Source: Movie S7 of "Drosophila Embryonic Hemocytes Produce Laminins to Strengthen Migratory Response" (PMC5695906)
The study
The authors ask what laminins, and which source of them, contribute to hemocyte migration in living embryos. LanB1 encodes a laminin β subunit; LanB1def is a deficiency removing it.

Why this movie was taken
It is one of a set in which hemocytes from the head mesoderm of a donor embryo are placed into the ventral nerve cord region of a host, then filmed after about 3 h of healing. Red: mCherry-Moesin, donor hemocytes, labelled control. Green: GFP-Moesin, host hemocytes, labelled LanB1def. Left: both channels; right: red only. Coloured lines are cell tracks. Live confocal imaging, about 7 min per time point (S7 caption); printed clock 0:00:00 to 1:38:01. Scale bar 30 µm.

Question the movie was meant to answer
How do the transplanted red hemocytes behave and move over time in this host?

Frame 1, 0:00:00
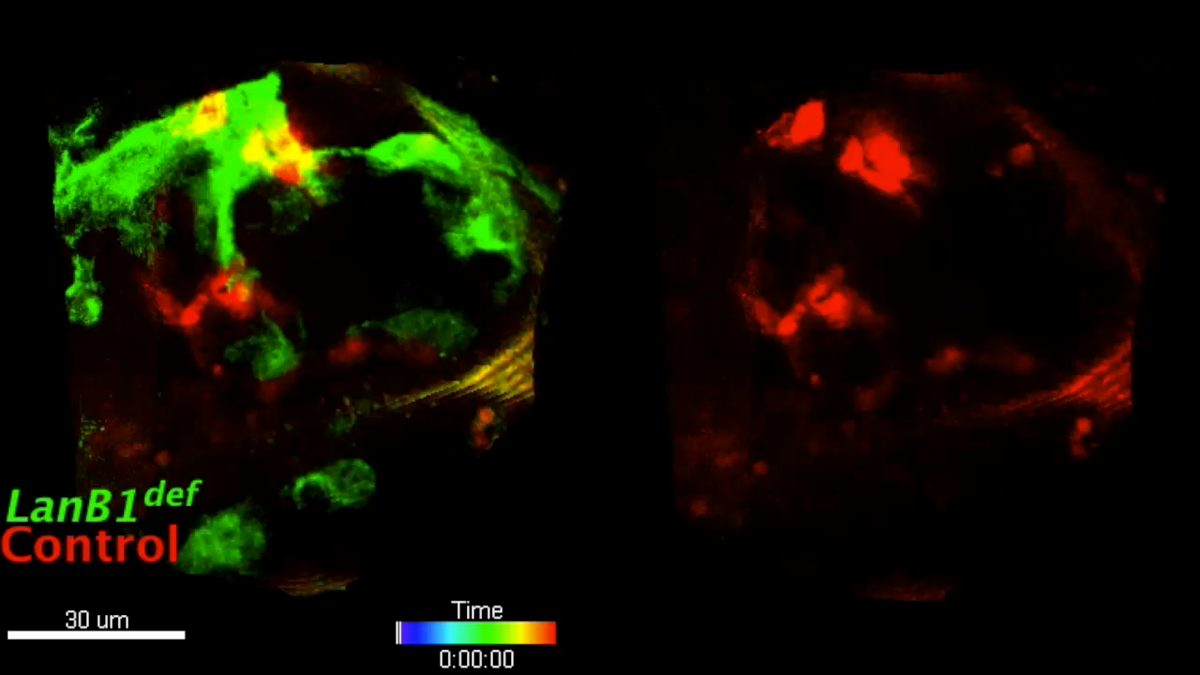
Hemocytes, the fly embryo's macrophages, arise in the head mesoderm and normally spread through the body along routes such as the ventral nerve cord, crawling with actin-rich lamellae, engulfing dead cells and depositing basement membrane. Laminin is an αβγ trimer, and LanB1 is the fly's only β subunit, so its loss should prevent normal trimer secretion (PMC6828711, PMC5714436). By the labels, control donor cells that can make laminin now sit in a host that cannot. The test is whether their own supply lets them move. A companion graft carries the opposite labels and fits the reversed caption, so the labels here are probably right.

Both Moesin reporters mark cortical F-actin. Host hemocytes are unevenly distributed: many merge into a dense mass that sends out a thick process and a thin bridge to a neighbouring group, while a few lie isolated. Such clumping would fit poor dispersal without laminin, but control host hemocytes also merge into bands in a companion control-into-control graft, so the wound or the site may be enough. Donor hemocytes have survived healing. Two compact groups overlap the host mass, by contact, stacking in depth or possibly engulfment, and a branched group touches the tip of the host process, its extensions suggesting active protrusion. Small round mCherry bodies may be cell fragments. The striated band present in both channels is probably autofluorescent or surface tissue. No tracks exist yet, so motility is still unknown.

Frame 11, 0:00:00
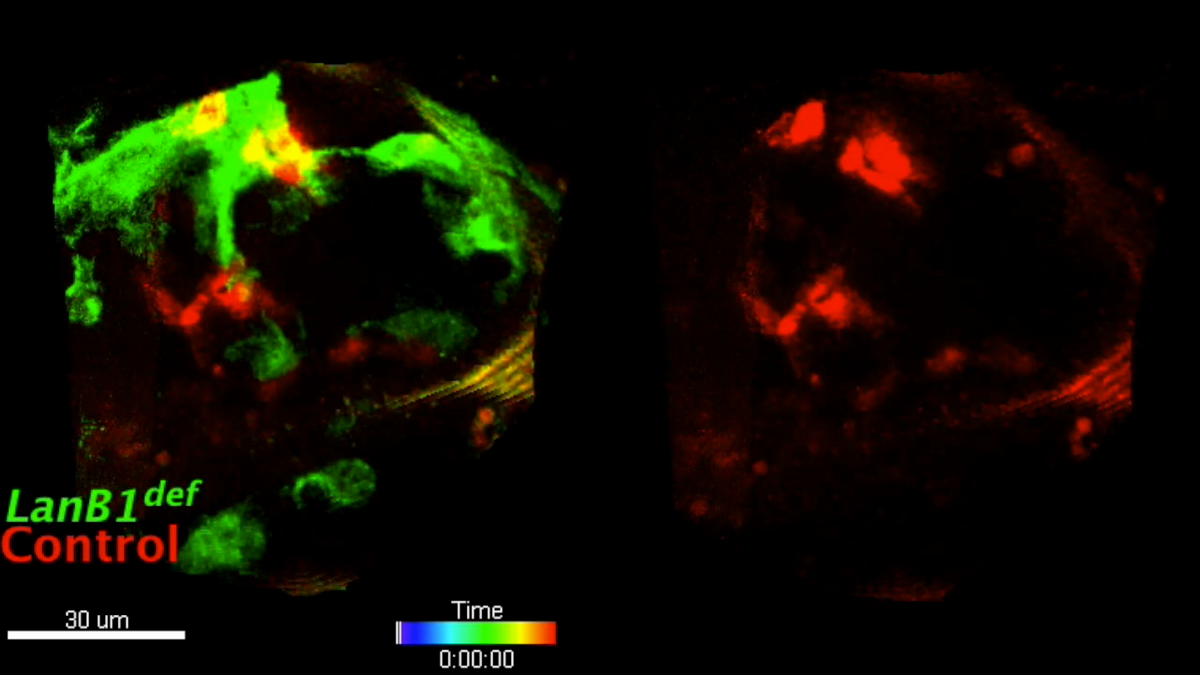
No biological time has passed: the clock still reads 0:00:00, and donor and host hemocytes keep the same outlines and contacts because this is the same time point held on screen. The stillness therefore says nothing about whether donor cells can move in a laminin-deficient host. With about 7 min between time points, the first real evidence will come when the clock advances.

The held view does show dark gaps within the mCherry-Moesin signal of the larger donor group at the host mass and of the branched group. These could be vacuoles holding engulfed corpses, which are common in embryonic hemocytes, or simply spaces between adjoining cells. A vacuole should travel with its cell, whereas a space should open or close as neighbours shift.

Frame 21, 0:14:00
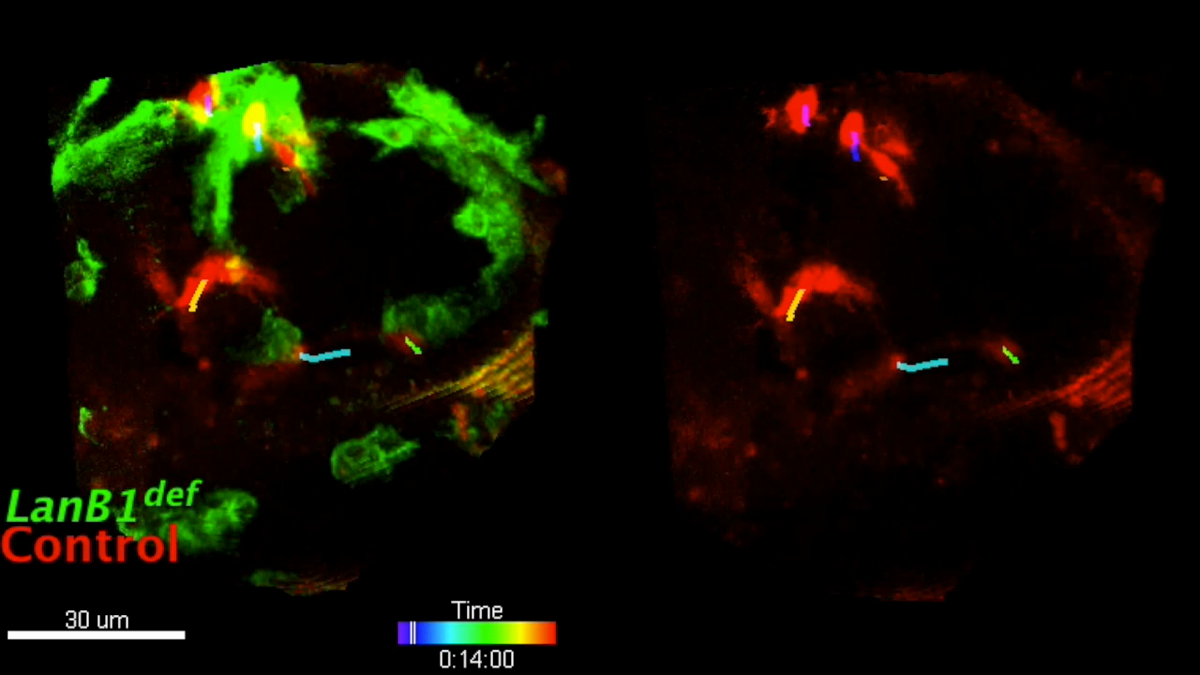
Donor hemocytes are alive and motile, but over these 14 minutes they mostly crawl locally. The fastest tracked cell covers about 8 µm, roughly 0.6 µm/min, and ends against a host hemocyte; the others shift about 3 to 5 µm. The striated tissue stays put, so this is not sample drift.

The larger donor group at the host mass separates into a compact cell and an elongated one pointing away, so much of its dark gap was probably a space between neighbours rather than a corpse vacuole. The branched group fuses into an arch and its gap closes, which favours the same reading there.

Host hemocytes are not frozen either. Their thin bridge breaks by 7 minutes, probably through failed adhesion or retraction, the thick process pulls back slightly from the donor arch, and an isolated host cell moves several micrometres. Laminin loss, if the labels are right, therefore does not abolish movement or actin remodelling, though too few cells are tracked to compare genotypes.

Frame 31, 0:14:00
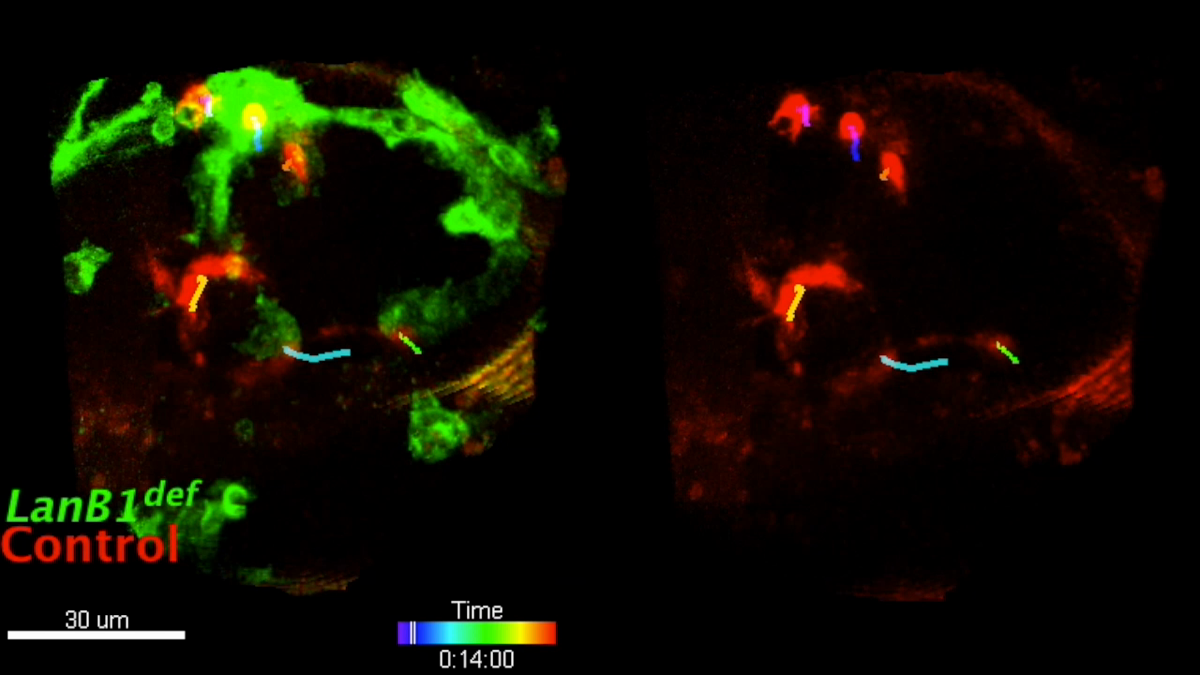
Donor hemocytes keep remodelling and crawling in short steps. Cells and tracks have changed although the clock still reads 0:14:00, so this is probably the next time point, about 21 minutes. The leading donor cell advances about 3 µm along the host hemocyte it had met, so contact has not stopped it; the others barely move.

The donor arch shortens its far arm and sends a process from its near end, turning over actin protrusions without much net travel. At the host mass, the elongated donor cell pulls in its tail and separates clearly from its compact neighbour. The other donor group there opens into a C around a dark space edged by GFP-Moesin, possibly a phagocytic cup or simply a wrapped host neighbour.

The host bridge is continuous and thick again, so its earlier break was reversible or partly out of view. An isolated host cell vanishes as one brightens about 12 µm away, by migration or a change in depth.

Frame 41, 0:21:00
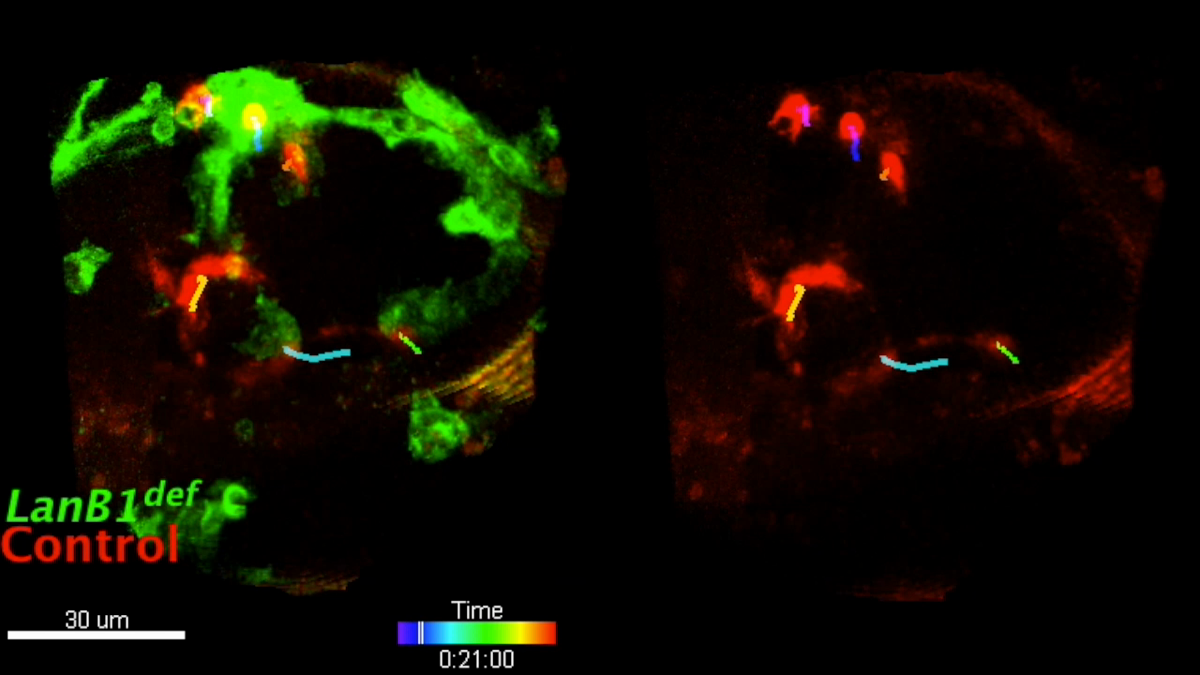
No further movement has occurred: donor and host hemocytes keep the same shapes, contacts and tracks while the clock changes to 0:21:00. The clock has caught up with an image already on screen, confirming that the last changes belonged to the 21-minute time point, so this is not a pause in migration.

The leading donor cell has therefore covered about 11 µm in 21 minutes, near 0.5 µm/min. In other work, wild-type hemocytes commonly crawl at one to a few µm/min, so this looks slow, although healing, crowding by host cells and sparse sampling could all contribute. This cell and the tracked donor cell nearest it give weak, drawn-out mCherry-Moesin signal, with a faint strand between them, whereas the arch and the donor cells at the host mass are bright and compact. The dim cells may be spread thin or lie deeper. Cell shape alone cannot show whether their own laminin is helping them move.

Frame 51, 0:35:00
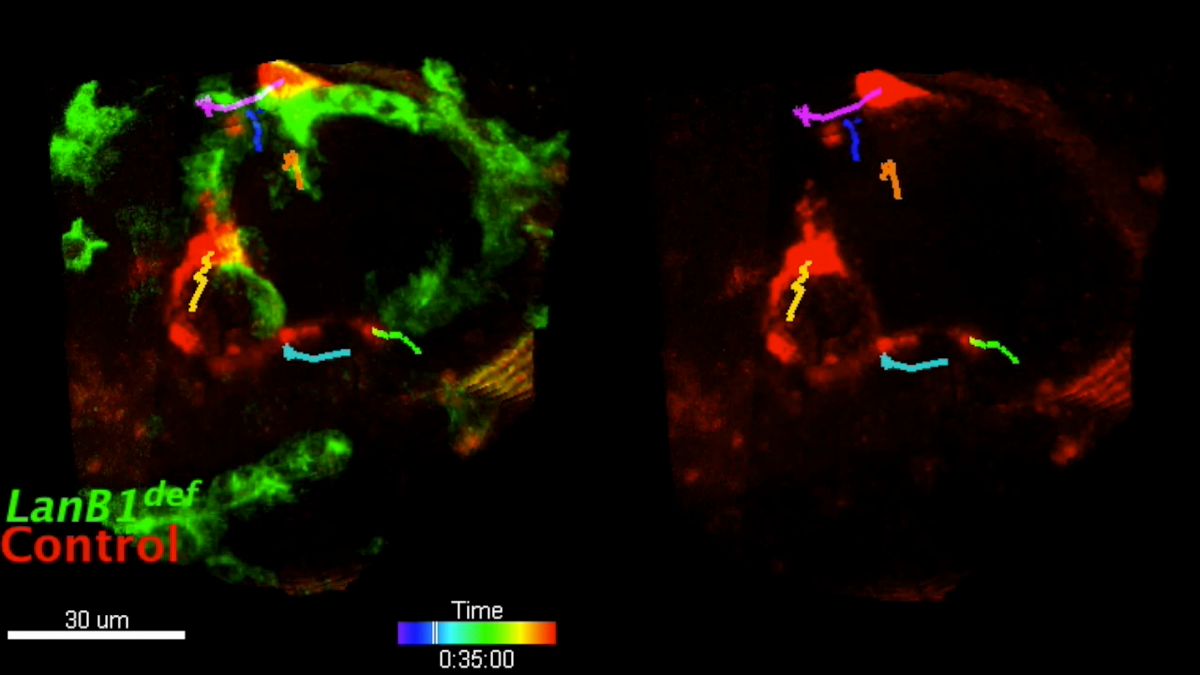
Donor hemocytes switch from small steps to large rearrangements. At the host mass, the three compact donor bodies shrink by 28 minutes and then largely vanish, while by 35 minutes a large, flattened donor cell lies along its outer edge. The track reads this as a jump of about 11 µm in one 7-minute step, near 1.6 µm/min, but the cell is far bigger than the body it is linked to. Fusion of tracks, respreading or arrival from another depth is as plausible as a sprint; the lost bodies could also have been engulfed.

The arch first contracts, then extends a process along the host process and an arm around a round, unlabelled structure, nearly closing a ring with a crescent-shaped host cell. The hemocytes probably crawl around this tissue surface. The leading donor cell stalls while its neighbour advances about 4 µm toward it.

A host cell apparently moves about 10 µm in 7 minutes, then a long host strand forms there. If labels and identity hold, laminin-deficient hemocytes can also move fast.

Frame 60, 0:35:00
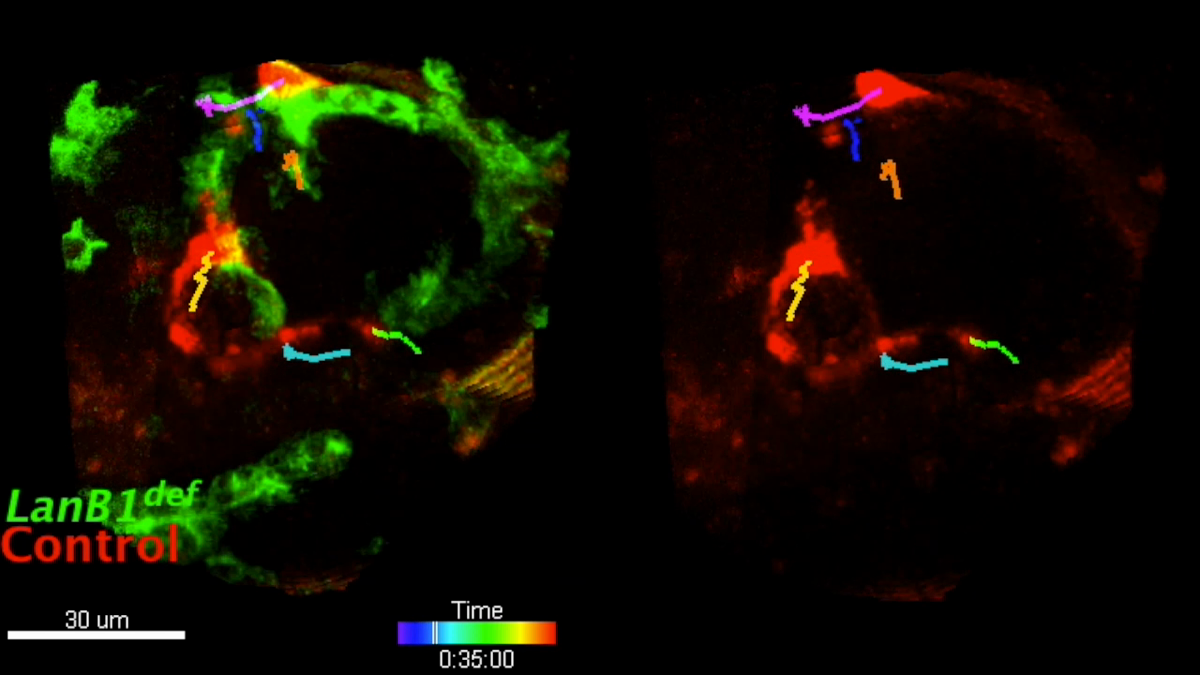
Neither donor nor host hemocytes change: the clock stays at 0:35:00 and every outline, contact and track endpoint is the same. This is the 35-minute time point held on screen, so it says nothing about whether the large rearrangements continue or stop.

The held view does help with the ring formed by the donor arch and the crescent-shaped host cell. The space it encloses is roughly 12 to 15 µm across, about the size of a whole hemocyte and larger than the usual apoptotic corpse. That favours hemocytes spreading around a neighbouring cell, tissue surface or cavity over one cell closing a phagocytic cup. Faint mCherry-Moesin continues along the host crescent's side, perhaps a thin donor lamella overlapping it. The leading donor cell's track ends at the ring's edge, so its stall could reflect contact with the cells there, though crowding or limited adhesion could also slow it.

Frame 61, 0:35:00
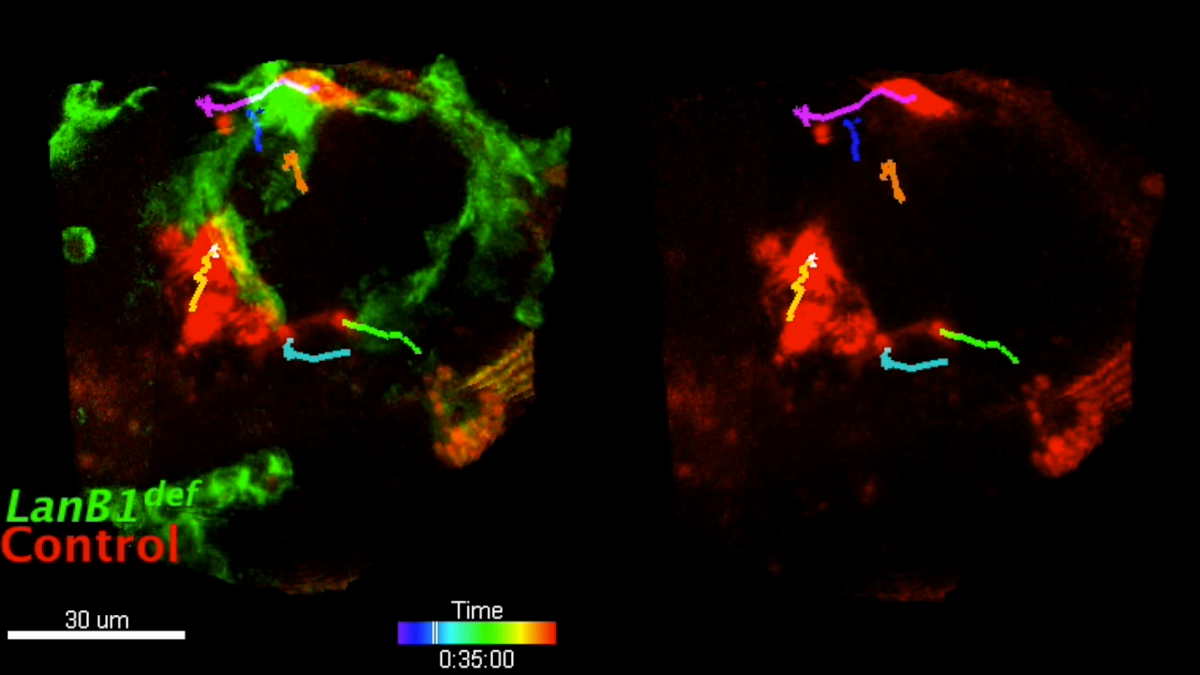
Donor cells of the arch now spread into a broad sheet about 20 µm across. Although the clock still reads 0:35:00, this is probably the 42-minute time point. Their mCherry-Moesin fills most of the ring space, probably by lamellae extending inward from the arms. The space was therefore passable, not a fixed obstacle, which weakens my earlier reading of a tissue structure being encircled. The host crescent straightens into a band along the sheet, with overlapping signal suggesting close contact or stacking in depth.

The donor cell at the outer edge advances another 6 µm, near 0.9 µm/min, so it is motile even if its earlier jump was a linking error. The leading cell stays stalled at the sheet while its neighbour closes about 5 µm toward it, along their connecting strand.

An isolated host hemocyte loses its spikes and rounds up, and the separate lower host strand shortens by about 10 µm, suggesting retraction or weak adhesion. A granular body appearing in both channels by the striated tissue may be autofluorescent.

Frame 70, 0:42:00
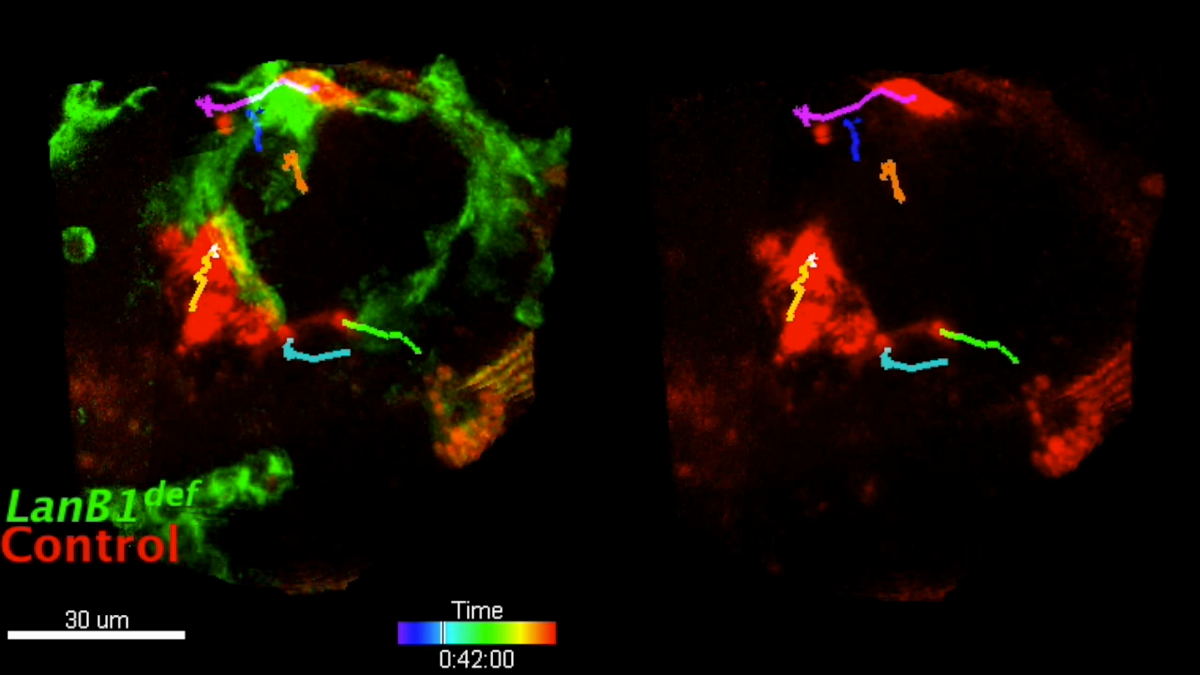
Donor and host hemocytes do not move in this interval: shapes, contacts and track ends stay the same as the clock catches up to 0:42:00. This confirms that the donor sheet's spreading belongs to the 42-minute time point and does not show that the cells have now paused.

The tracks so far show two donor cells converging on the sheet. The former leader has gained about 11 µm and stalled at its edge, while its neighbour has made roughly 13 µm of net progress, near 0.3 µm/min. A shared cue, adhesion or tension along their connecting strand could each explain this convergence. In other work, wild-type hemocytes usually repel one another after collision, a response called contact inhibition of locomotion, which helps them disperse. The leader has not visibly backed away since reaching the sheet, so that response may be weak here, or crowding may leave it no room. The sheet's own track may partly reflect its centre shifting as it spreads.

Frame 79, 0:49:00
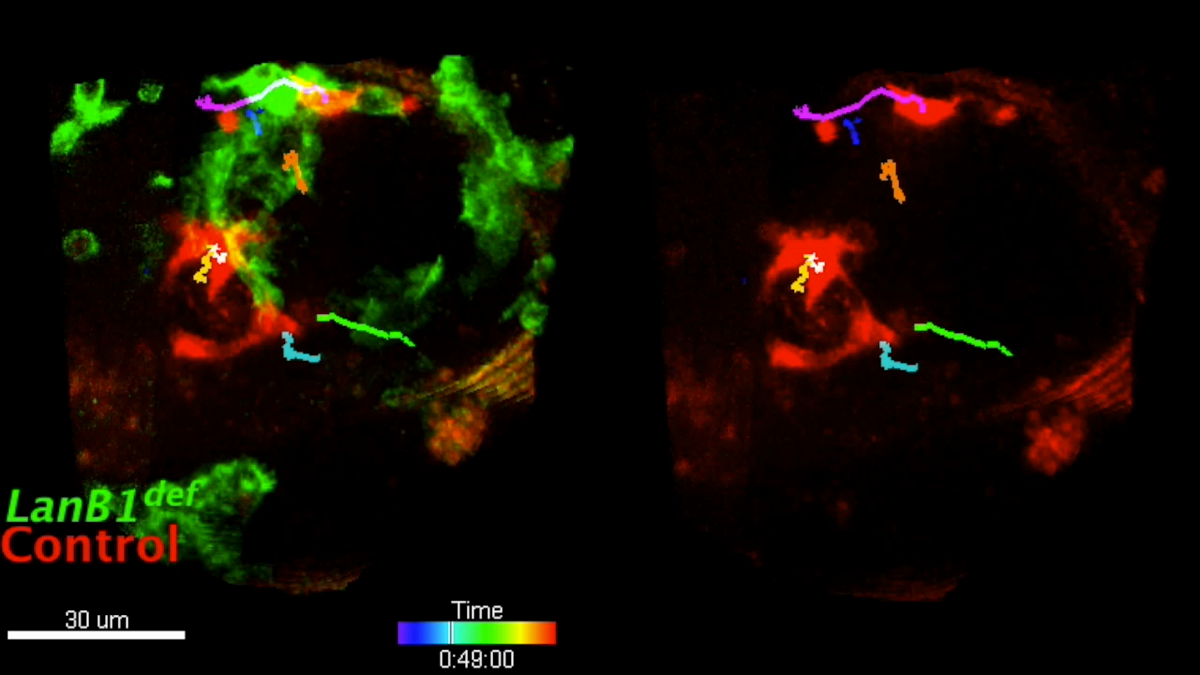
Donor hemocytes reverse their spreading: within 7 minutes the broad sheet draws into a dense body beside the host band and a thin curved arm, reopening a gap about 14 µm wide. Faint mCherry-Moesin strands remain inside it, so lamellae have probably thinned or retracted there, or moved out of depth. Because a gap recurs in nearly the same place, the encircled-structure idea I had downgraded becomes plausible again; a large vacuole is also possible.

The trailing donor cell advances about 4 to 5 µm toward the stalled leader as their strand shortens and fades. This fits retraction or tension pulling it in, although its weak signal makes the track uncertain. The donor cell at the host mass moves only 2 to 3 µm, while an mCherry-Moesin spot appears ahead of it, perhaps a protrusion tip or fragment.

Host hemocytes remodel too: the host arc loses its link to the lower strand, while thin processes spread into a meshwork beside the donor cells. Both populations therefore protrude actively, with little net dispersal.

